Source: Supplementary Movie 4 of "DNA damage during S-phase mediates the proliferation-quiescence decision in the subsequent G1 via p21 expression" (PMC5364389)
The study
The authors follow the CDK inhibitor p21 in single living human hTert-RPE1 cells (non-transformed, immortalised) to ask what it does in cells growing without any added DNA-damaging agent.

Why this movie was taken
To view p21 and a DNA damage marker together in the same living cells. The cells are unperturbed: no drug or siRNA. Green is p21-GFP, with GFP added to both copies of the endogenous p21 gene; it is a nuclear protein and brightness reports its level. Red is mRuby-53BP1, stably expressed from a plasmid; 53BP1 gathers at DNA double-strand breaks in G1, where it can appear as bright spots (foci). Red and green together look yellow. Single panel, two-colour overlay. The caption says the cell shown at the start is in G2. Methods for live imaging: spinning disk confocal, 20x objective, one image every 10 min. The printed clock (apparently h:min:s) runs from 0 to 5 h in the usable frames. No scale bar is given.

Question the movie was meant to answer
How do the distribution of 53BP1 and the level of p21-GFP behave over time in the cells followed, and is there any relation between the two?

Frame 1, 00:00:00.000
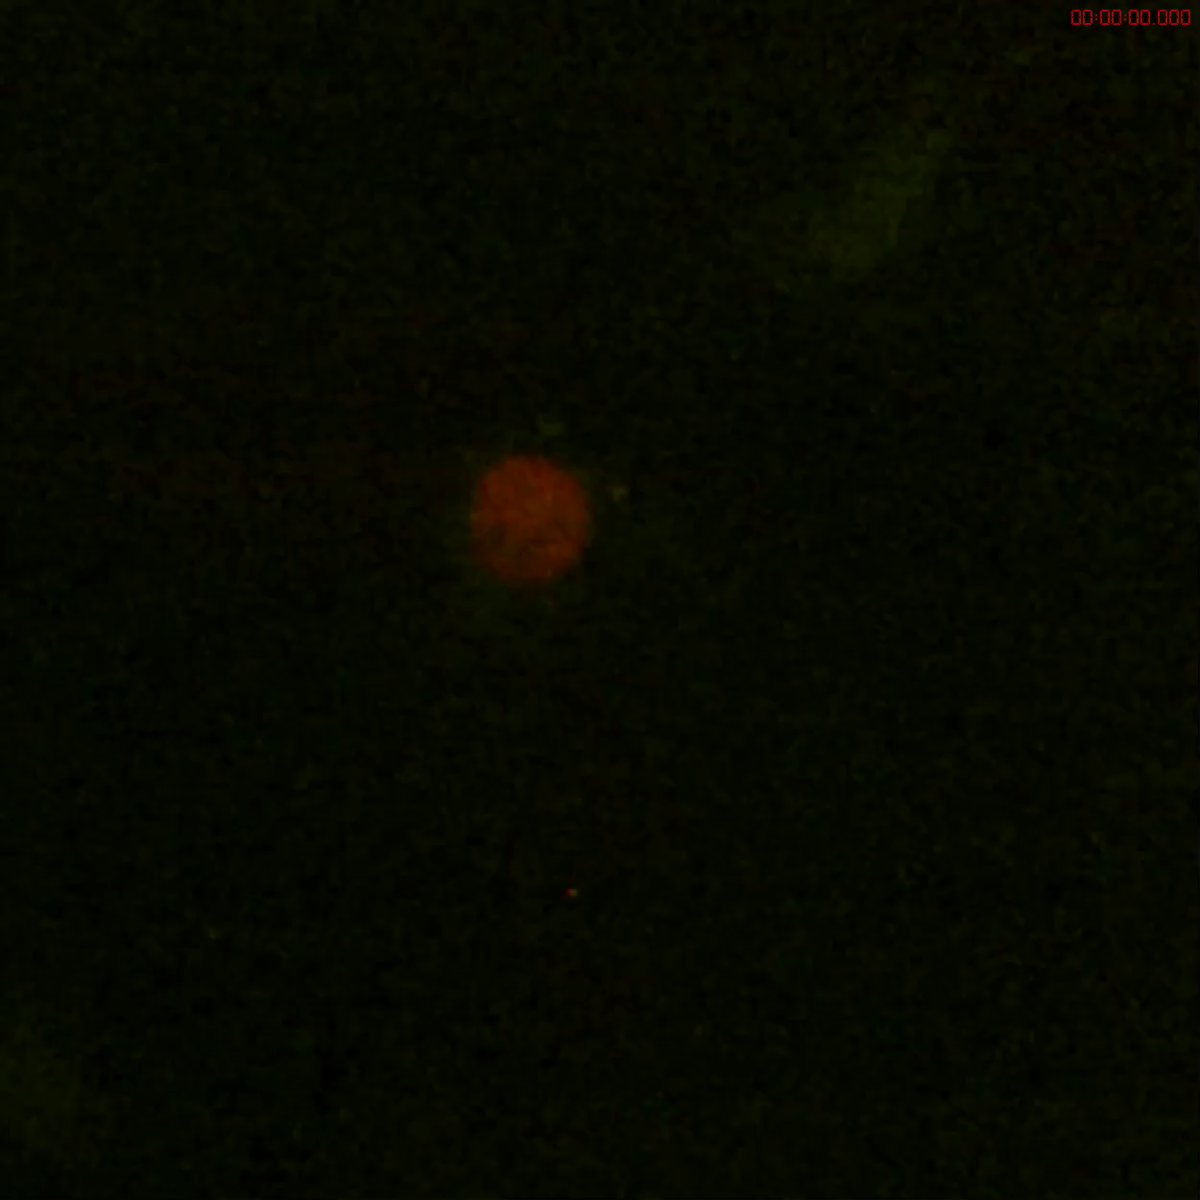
An RPE1 cell is being followed for two linked parts of its damage response. From other work, 53BP1 moves freely through the nucleoplasm until a double-strand break modifies the surrounding histones, which hold it there as a focus. Break signalling also activates p53, which drives transcription of p21. p21 binds and inhibits cyclin-CDK complexes, and can hold a cell in G1 or delay it in G2. Ubiquitin ligases destroy p21 quickly, especially in S phase, so its level reflects the balance of synthesis and degradation. Because no damaging agent is added, any lesion here must arise from the cell's own activity, for example incomplete DNA replication. The experiment asks whether 53BP1 foci and p21 rise together, and in which order.

At the start, the cell, in G2 according to the caption, keeps 53BP1 spread through one intact, rounded nucleus, with no distinct foci; the dimmer patches are probably nucleoli. p21-GFP is barely detectable in this nucleus, consistent with little p21 restraining its CDKs. This does not prove that the DNA is undamaged: small lesions could escape a 20x objective, and 53BP1 may not mark under-replicated DNA until after division. The faint GFP haze elsewhere probably comes from neighbouring cells with little p21 or from autofluorescence; they show no clear mRuby-53BP1.

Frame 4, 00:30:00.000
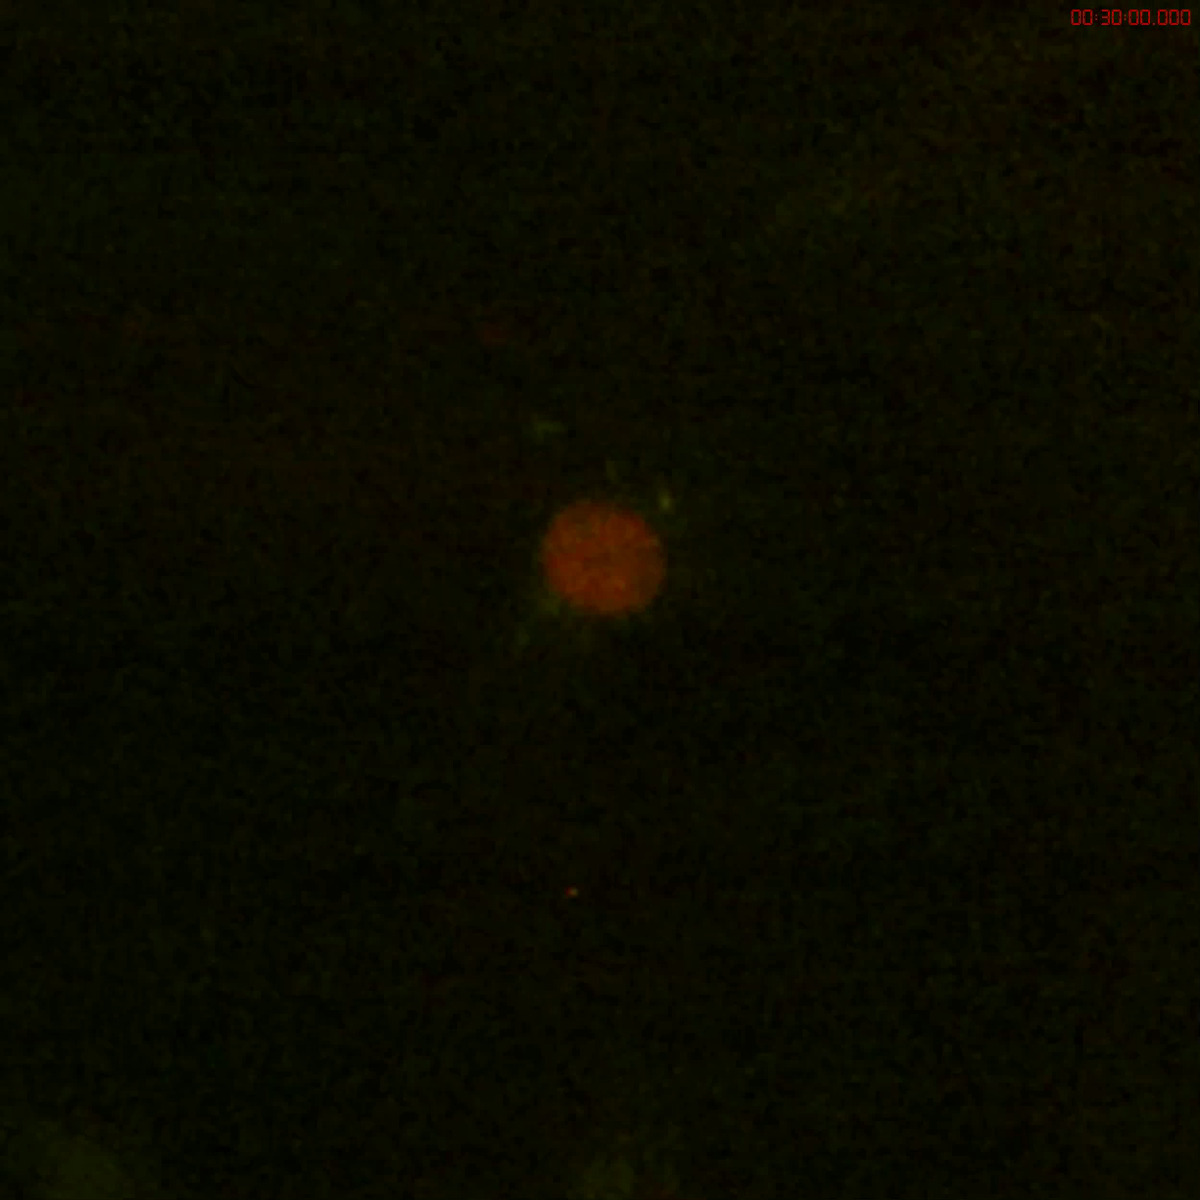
The cell is still in interphase, with no sign of a strong damage response. 53BP1 stays spread through the nucleus with a sharp outer edge and no distinct foci, so the nuclear envelope is still holding it in and mitosis has not visibly begun. p21-GFP is still low, at under a third of the diffuse 53BP1 signal. It has edged up since 00:10, but 53BP1 has also become more concentrated as the nucleus's outline shrank by about a quarter, and the cytoplasmic haze has brightened, so part of the gain is probably not new p21. Thirty minutes is also too short to rule out a p53 response: in a companion movie of the related p21-GFP reporter line, the p53-stabilising drug Nutlin-3 made nuclei clearly brighter only after about 90 minutes.

The nucleus has shifted by more than half its own diameter and was briefly more oval before rounding again. RPE1 cells are motile, but a neighbour shifts sideways with it in the last ten minutes, so part of the movement is the field rather than migration. Rounding before mitosis could contribute to the shape change, but nothing here shows it. The GFP specks beside the nucleus are probably autofluorescent vesicles, since p21 is nuclear. One neighbour's haze has faded, through movement, defocus or real signal loss.

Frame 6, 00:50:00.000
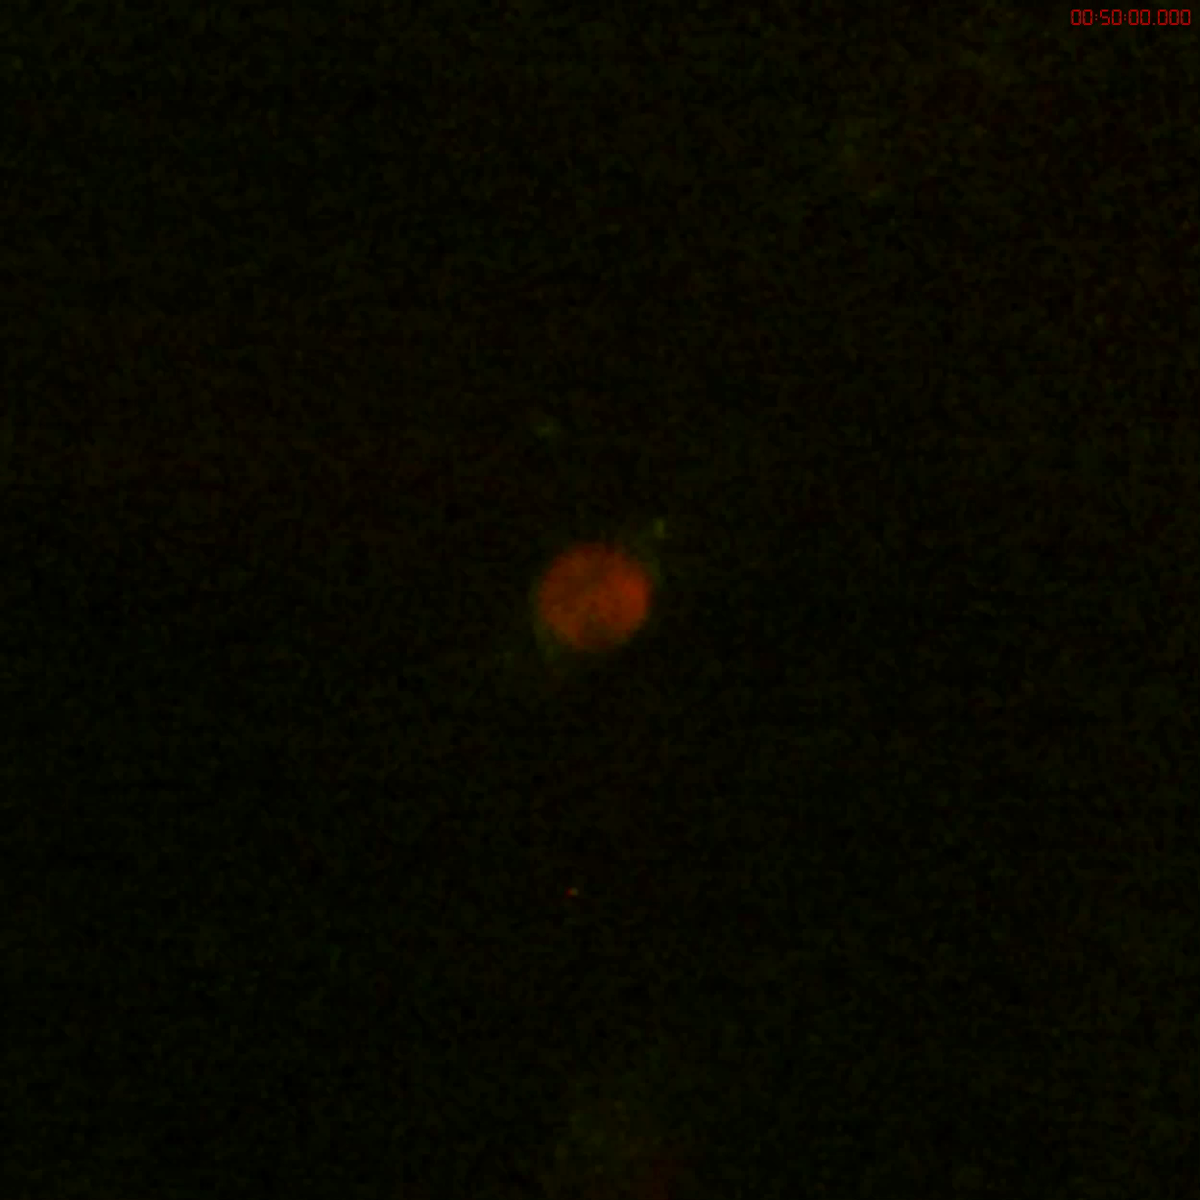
The cell is still holding 53BP1 inside an intact nucleus, but the protein is now less evenly spread, as it might be if chromatin were beginning to reorganise late in G2. 53BP1 has become slightly richer along one side of the nucleus and dimmer in broad patches, without forming a compact focus. Condensing chromatin would exclude nucleoplasmic protein and could produce this patchiness, but nucleoli or a tilt of the nucleus would look similar, so prophase is only a possibility. The sharp nuclear edge means that envelope breakdown has not visibly happened.

p21-GFP has not risen inside the nucleus. The faint GFP haze hugging its outside is probably cytoplasmic autofluorescence, perhaps gathered closer if the cell is starting to round up. With neither clear foci nor accumulating p21, there is still no visible sign of a strong checkpoint response, and the nucleus keeps drifting as the cell moves.

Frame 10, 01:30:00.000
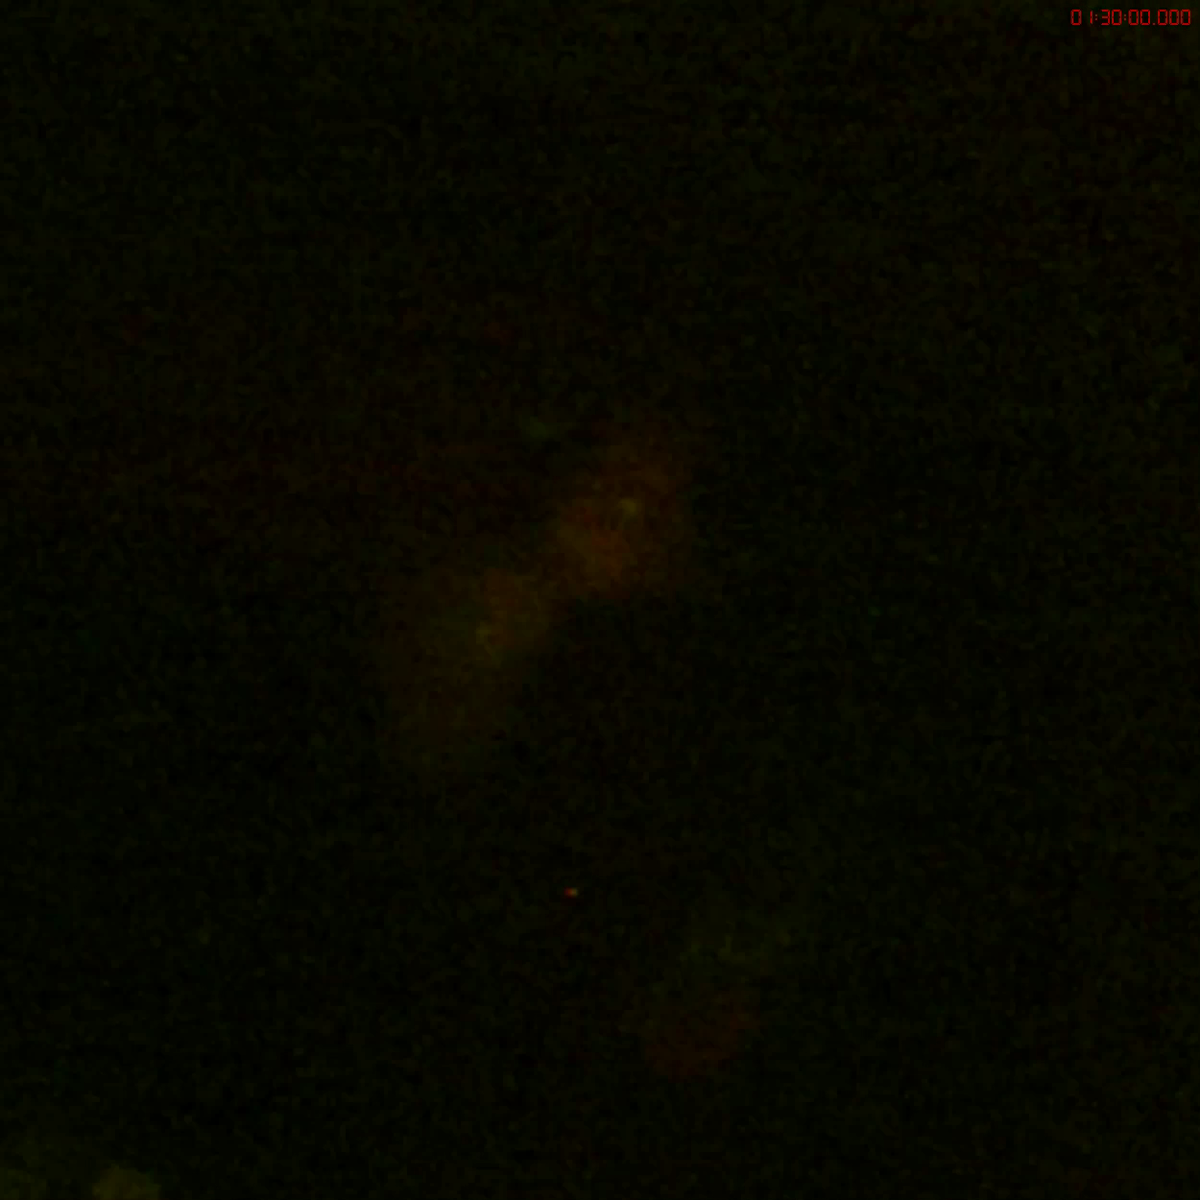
The cell has entered mitosis and divided in about half an hour, so no checkpoint was holding it in G2. By 01:00 the nuclear envelope had broken down: 53BP1 had spread from the nucleus through the whole cell, and this dilution explains most of its dimming. That timing makes prophase the likelier cause of the patchiness at 00:50. The cell then became more compact and, by 01:20, had cleaved into two daughters.

The daughters are now spreading apart, and each has a slightly 53BP1-richer patch near their shared border, probably a re-forming nucleus starting to import it. No 53BP1 foci are evident. In other work, mitotic kinases keep 53BP1 off breaks until G1, so inherited lesions could still be unmarked. The GFP-bright specks, about one per daughter, are probably autofluorescent vesicles partitioned at division, and neither daughter shows clear nuclear p21.

A neighbour has faint, probably nuclear 53BP1, so the expression is not confined to this lineage.

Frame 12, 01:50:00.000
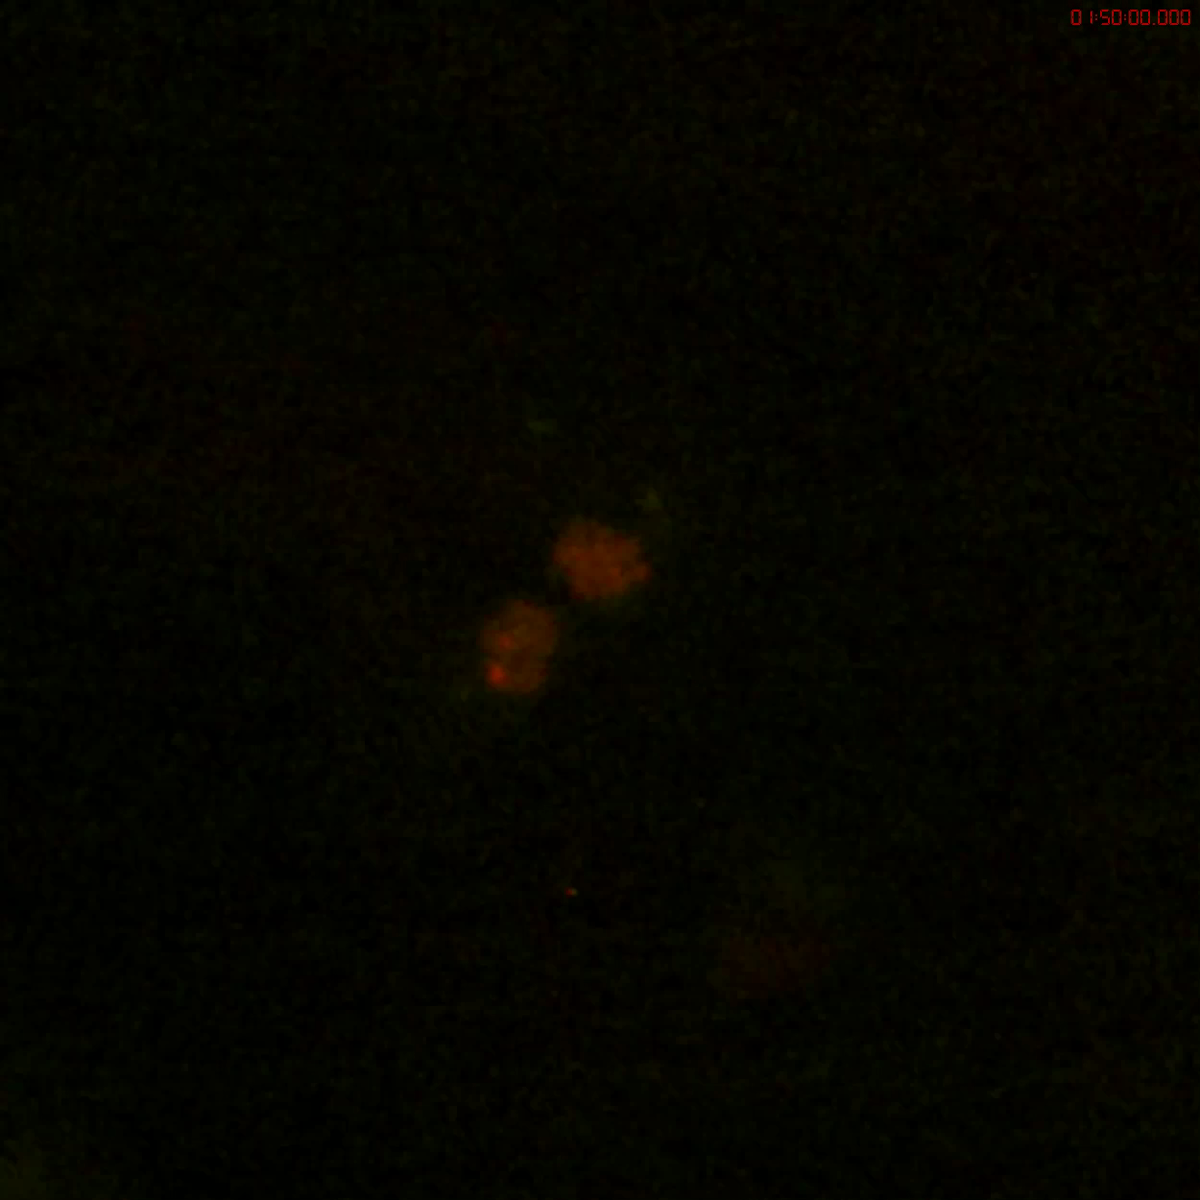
Both daughters have rebuilt their nuclei and entered early G1, and one is now gathering 53BP1 at two sites. By 01:40 each had concentrated 53BP1 into a small, irregular nucleus while its cytoplasm dimmed, so the new envelopes were sealed and importing. The nuclei then swelled and rounded somewhat by 01:50, as expected when chromatin decondenses.

One daughter already had two small 53BP1-rich spots at 01:40. By 01:50 the one at the nuclear edge stands out clearly, and the other, deeper in the nucleus, is weaker but in the same relative place. The loss of mitotic kinase activity, with 53BP1 dephosphorylated late in mitosis (PMC6751209), probably lets it bind lesions carried through division, perhaps DNA left under-replicated in the mother, though damage during mitosis is also possible. Its sister is uneven but has no comparably distinct focus. In other work such foci often arise symmetrically in both daughters (PMC5751214), so these sisters may differ in inherited damage, or in focal plane.

Neither nucleus has clearly accumulated p21-GFP, and the two are equally dim in it. The focus-bearing daughter has a slightly larger GFP share only because its diffuse 53BP1 is about a fifth lower than its sister's. Here 53BP1 gathering precedes any obvious p21 rise. The GFP specks lie outside the nuclei, supporting the vesicle reading.

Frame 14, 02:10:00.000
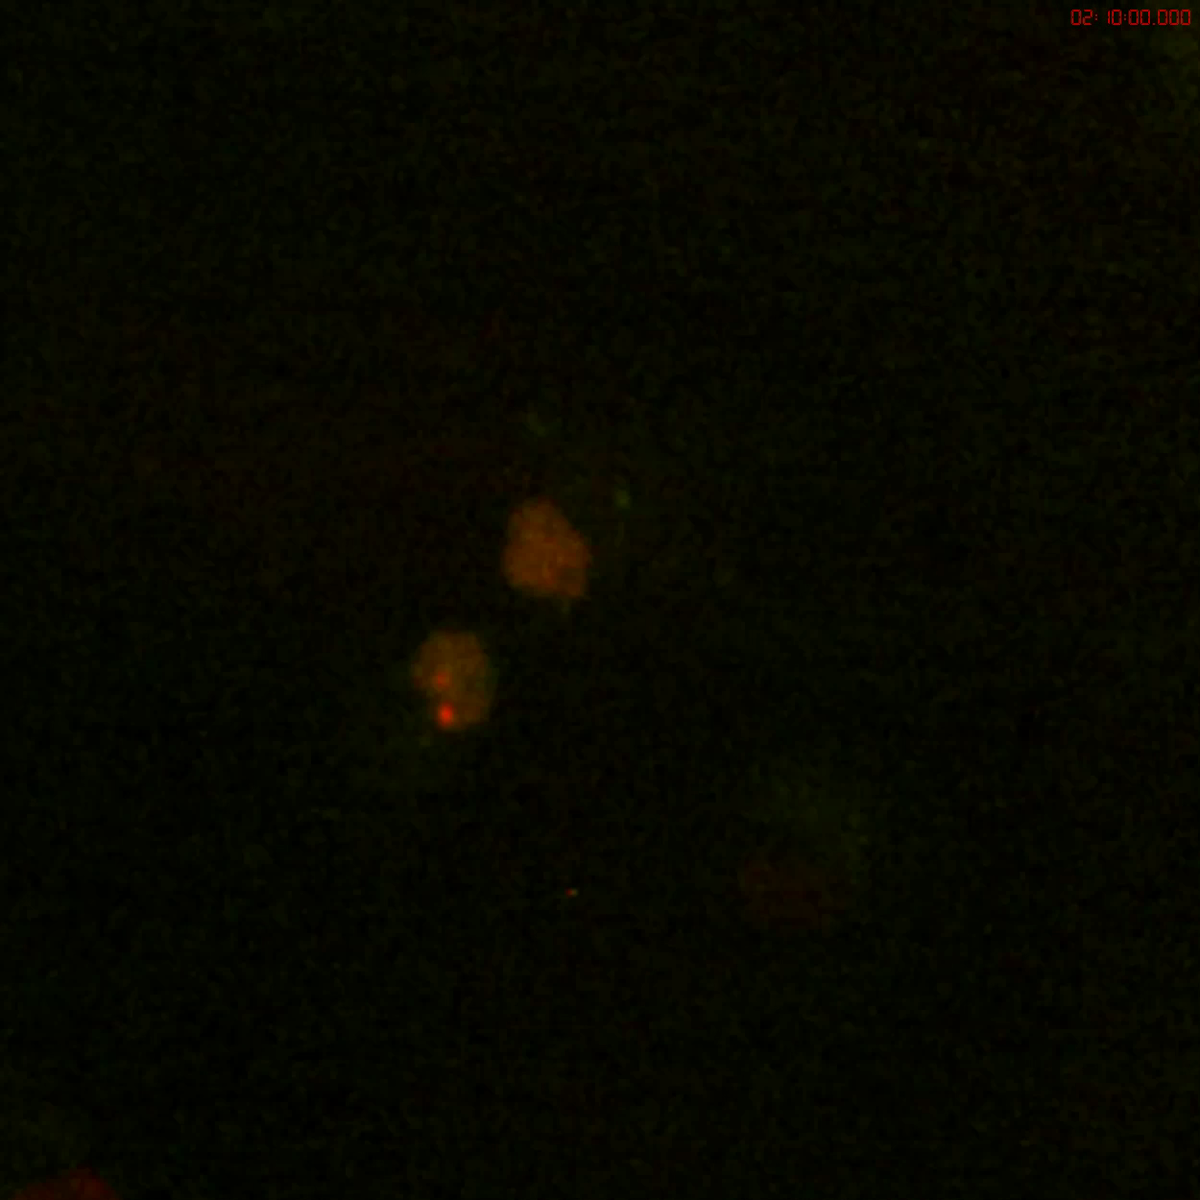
The focus-bearing daughter is consolidating its 53BP1 response, while both daughters gain a little p21. The spot at its nuclear edge had become compact and about twice as strong by 02:00 and persists at 02:10, with a weaker second one deeper in the nucleus. This persistence supports 53BP1 being held on damaged chromatin rather than unevenly imported, and neither lesion has been cleared within 20 minutes.

Between 01:50 and 02:00 nuclear p21-GFP rose by about half in both daughters, to the same level with and without foci, and it has not risen further by 02:10. Diffuse 53BP1 increased too, as import continued. This early gain therefore does not follow the lesion: import of p21 already in the cytoplasm, or synthesis begun from p21 mRNA or p53 activity shared from the mother, would explain it better. The focus-bearing daughter has the larger GFP share of signal only because its diffuse 53BP1 is lower, some of it perhaps drawn into the foci.

The daughters keep moving apart as they spread, and their nuclei remain close in size, so they start G1 matched in size and p21 and differ visibly in 53BP1 foci.

